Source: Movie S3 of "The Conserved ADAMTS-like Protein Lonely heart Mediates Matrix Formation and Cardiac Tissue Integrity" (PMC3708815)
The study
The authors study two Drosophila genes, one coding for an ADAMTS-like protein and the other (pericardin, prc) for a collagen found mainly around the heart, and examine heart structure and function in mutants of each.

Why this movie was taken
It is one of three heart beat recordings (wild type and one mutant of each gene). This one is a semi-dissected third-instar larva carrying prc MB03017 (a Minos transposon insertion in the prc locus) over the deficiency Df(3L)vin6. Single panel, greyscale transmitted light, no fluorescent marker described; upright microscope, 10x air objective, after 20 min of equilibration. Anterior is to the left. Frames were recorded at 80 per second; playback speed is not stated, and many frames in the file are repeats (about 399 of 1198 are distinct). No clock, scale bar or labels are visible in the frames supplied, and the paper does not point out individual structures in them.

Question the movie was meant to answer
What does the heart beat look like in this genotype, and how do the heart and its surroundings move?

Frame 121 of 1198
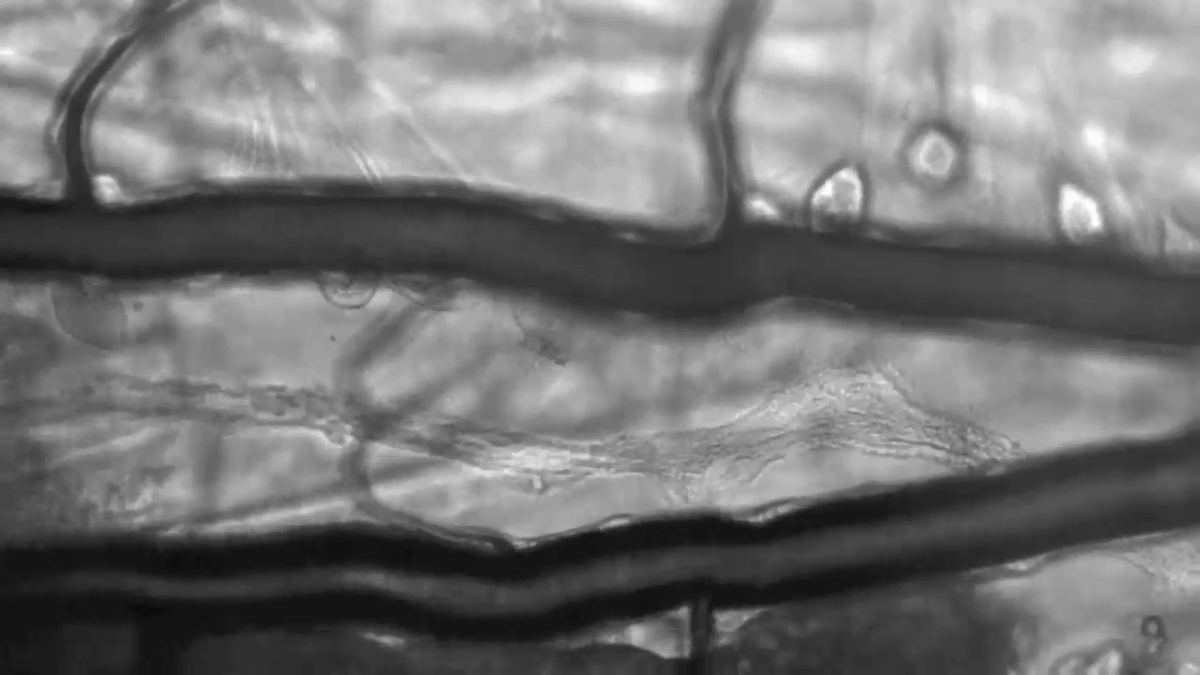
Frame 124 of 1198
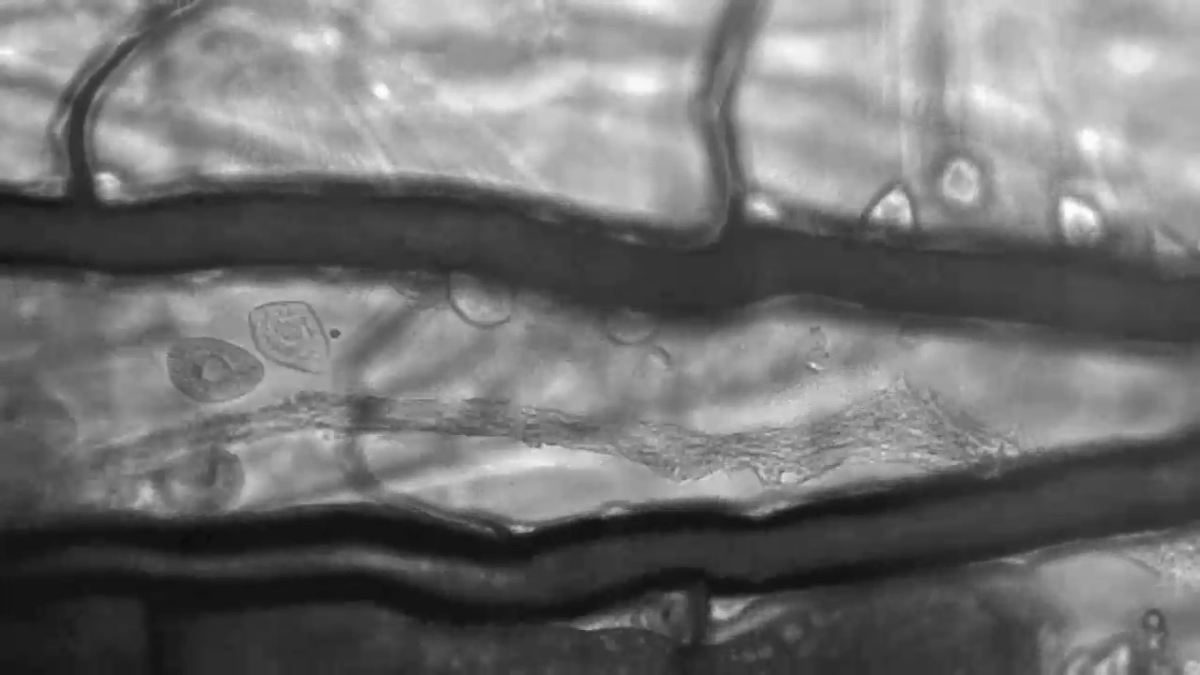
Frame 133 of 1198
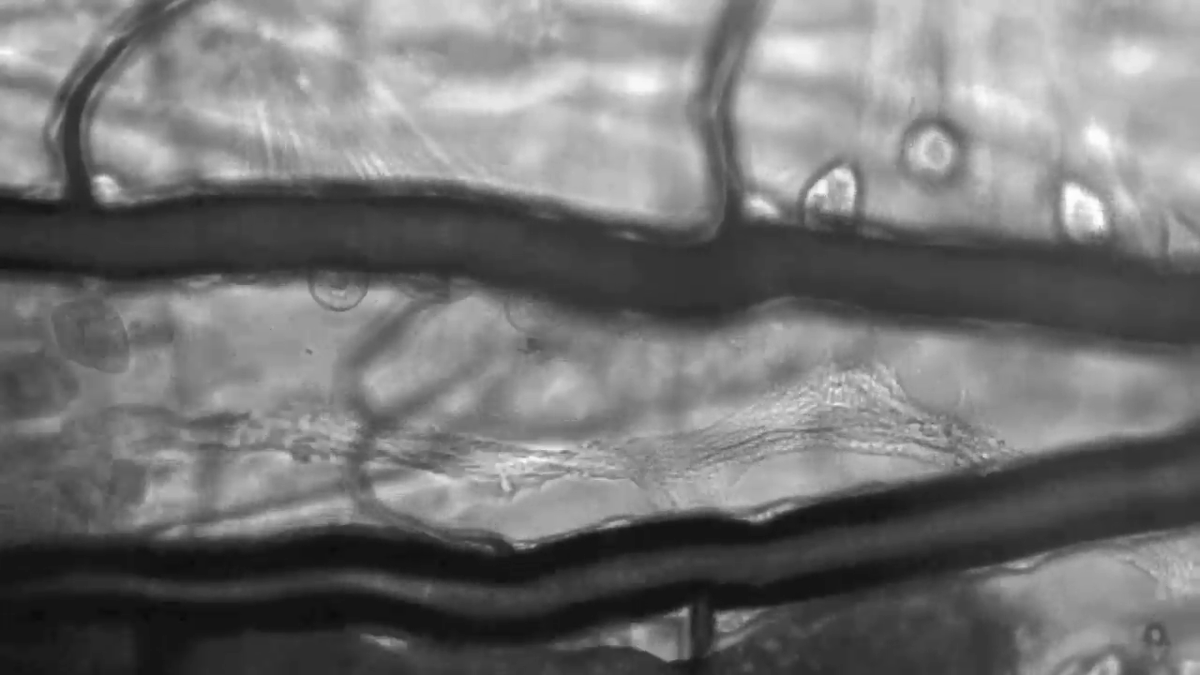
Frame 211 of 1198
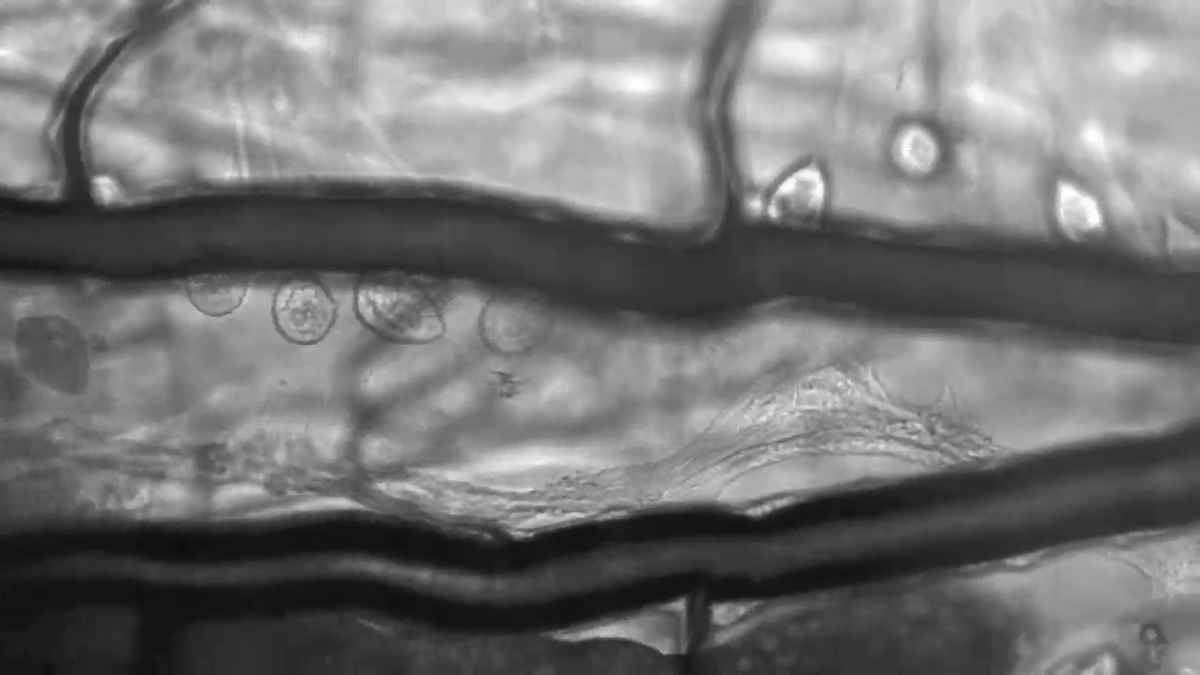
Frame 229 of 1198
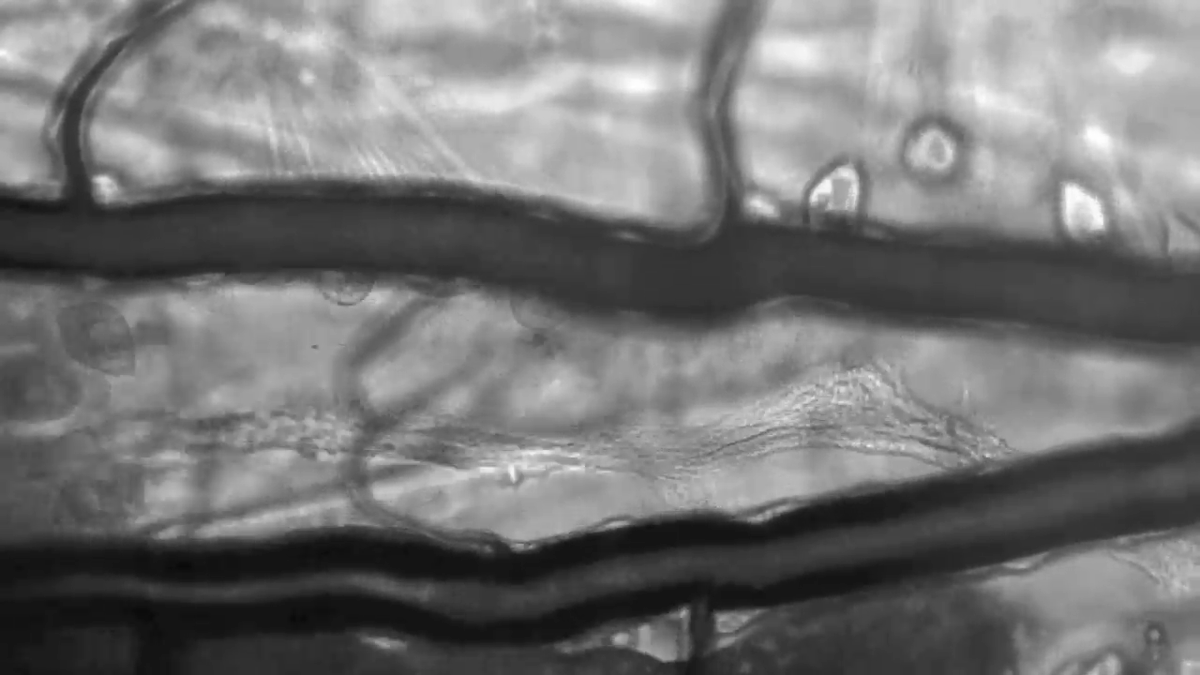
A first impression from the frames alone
Shortening may be concentrated in the posterior fibrous sheet while the middle of the cord travels almost as a rigid strap. Seen by eye: two material marks on the cord, a pair of rounded bumps and a bright spur further posterior, keep about the same spacing at rest (240, 479, 582), under slow load (548, 853) and after beats (924, 1069). During jerks (35, 124, 1061) the posterior sheet shortens and bunches while its tip hardly moves. Inference: the main length change lies posterior to the spur, so the disordered-looking sheet could be the contracting part. It might instead be slack material folded by force from elsewhere. The notes assumed that the cord itself shortens.

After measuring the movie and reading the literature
The whole mutant heart cord shortens, not just the sheet
In this fly larva lacking a heart collagen, the middle of the collapsed heart cord does not ride along as a stiff strap during beats: in all five beats where it could be measured it shortened by 14-36%, and in the three with a full segment reading roughly in proportion to the sheet behind it.

The larva in this movie lacks a heart collagen, and its heart has collapsed to a thin cord ending behind in a fibrous sheet. The first reader saw that two marks on the cord, a pair of bumps and a bright spur, keep their spacing, and proposed that mainly the sheet shortens.

First, what could not be tested. Whether the mid-cord actively contracts needs calcium, force or a cut. The wild-type and loh movies gave no usable comparison: dense flow failed its positive control and patch tracking was incoherent in loh.

Half of the observation holds. At rest, in slow movements and just after beats the marks are 204.6 ± 2.4 px apart (14 readings). The sheet shortens in jerks and its tip moves little.

The half that carries the idea fails. There are ten beats; both marks were readable during shortening in five, and spacing fell in all five. In beat 3 it goes 207, 192, 178, 139, 145, 167, 194, 204 px from frame 117 to 133; at 125 three serial segments stand at 0.68, 0.69 and 0.67 of rest. Beat 5 reaches 0.68, 0.67, 0.75 at 223, beat 8 0.76, 0.69, 0.73 at 963. Beats 2 and 4 give one frame each, 161 and 174 px, read by eye on a check. The mid-cord, 28-29% of the length, carries 20-33% of the loss. It is therefore roughly proportional, with two frames below share (123, 963). Seeded template matching agrees, though at 225 it barely separates the two positions and its seeds came from the eye.

Why did it look rigid? Most frames compared were rest or recovery frames, and 1061 is late relaxation, with spacing already about 200 px.

The simplest account is that the collapsed tube contracts lengthwise along its visible length from a nearly fixed posterior end. This is inferred: in a series chain a pull from the sheet alone should not shorten the mid-cord. Recoil after a drop in anterior load is not excluded. Tilt is unlikely, since about 47 degrees would be needed while both marks remain visible.

The paper already says this in general terms, a changed contraction of the whole organ along the posterior-anterior axis, and Fig 2Q, same genotype, shows lengthwise cross-banded actin in a thin cord. Fig 3 measures dye output only. Related papers describe collapse and shortening of hearts lacking matrix. What remains as new is a segment measurement in one animal that supports the authors.

Limits: one animal, eye readings with an assumed 6 px error, five beats unreadable at peak.

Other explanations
1. Shortening concentrated in the sheet, middle rigid (the proposal): about 3%. For: constant spacing in rest and recovery. Against: 5 of 5 readable beats.
2. Foreshortening by tilt: about 7%. For: the cord moves in the image and changes focus. Against: 205 to 139 px needs about 47 degrees, about 150 px of depth; with n.a. 0.30 one end should blur, yet bumps, spur and fibres are visible together at 123, 127, 129. Inference; pixel size not given.
3. Passive elastic mid-cord recoiling as anterior load drops: about 10%. For: anterior end out of view, loosely held. Against: slow movements leave spacing at 202-205 px. Not excluded; it would leave the spacing result intact.
4. Sheet as slack folded by force from elsewhere: about 3%. For: hanging fold on its edge at peak. Against: shortens by a similar fraction, in phase.
5. Mark misidentification: about 5%. Against: smooth rise and fall through neighbouring frames in beats 3 and 5.

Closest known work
Nearest: PMC3708815 (opened in part, source): same movie, whole-organ lengthwise contraction and altered actin. Left over: only the segment measurement in one animal, which supports its statement. PMC5936059 (opened in part): other pericardin alleles, tube collapse and F-actin disarray; no regional strain in the passages read. PMC4068974 (opened in part): laminin/collagen IV mutant embryos, heart loses posterior anchorage and shortens; slow, not per beat. PMC13542457 (opened in part): mosquito Prc/Loh and contraction direction; different question.

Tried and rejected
Free NCC tracking through jerks jumped to static background (14). The quiet-phase tracker lost the spur onto the trachea after frame 357; that part is discarded and the spur read by eye (16). TV-L1 flow returned 2.5 px for a known 25-30 px step (32), so its wild-type and loh values (27) count for nothing. Cord-width measure was unstable (32), so thickening is not claimed. Patch tracking found the known step in the main movie but was mixed in wild type and incoherent in loh (36). Field shift checked by patch registration (5): the reference patch itself moves about 5 px in beats, small against 40-70 px of shortening.

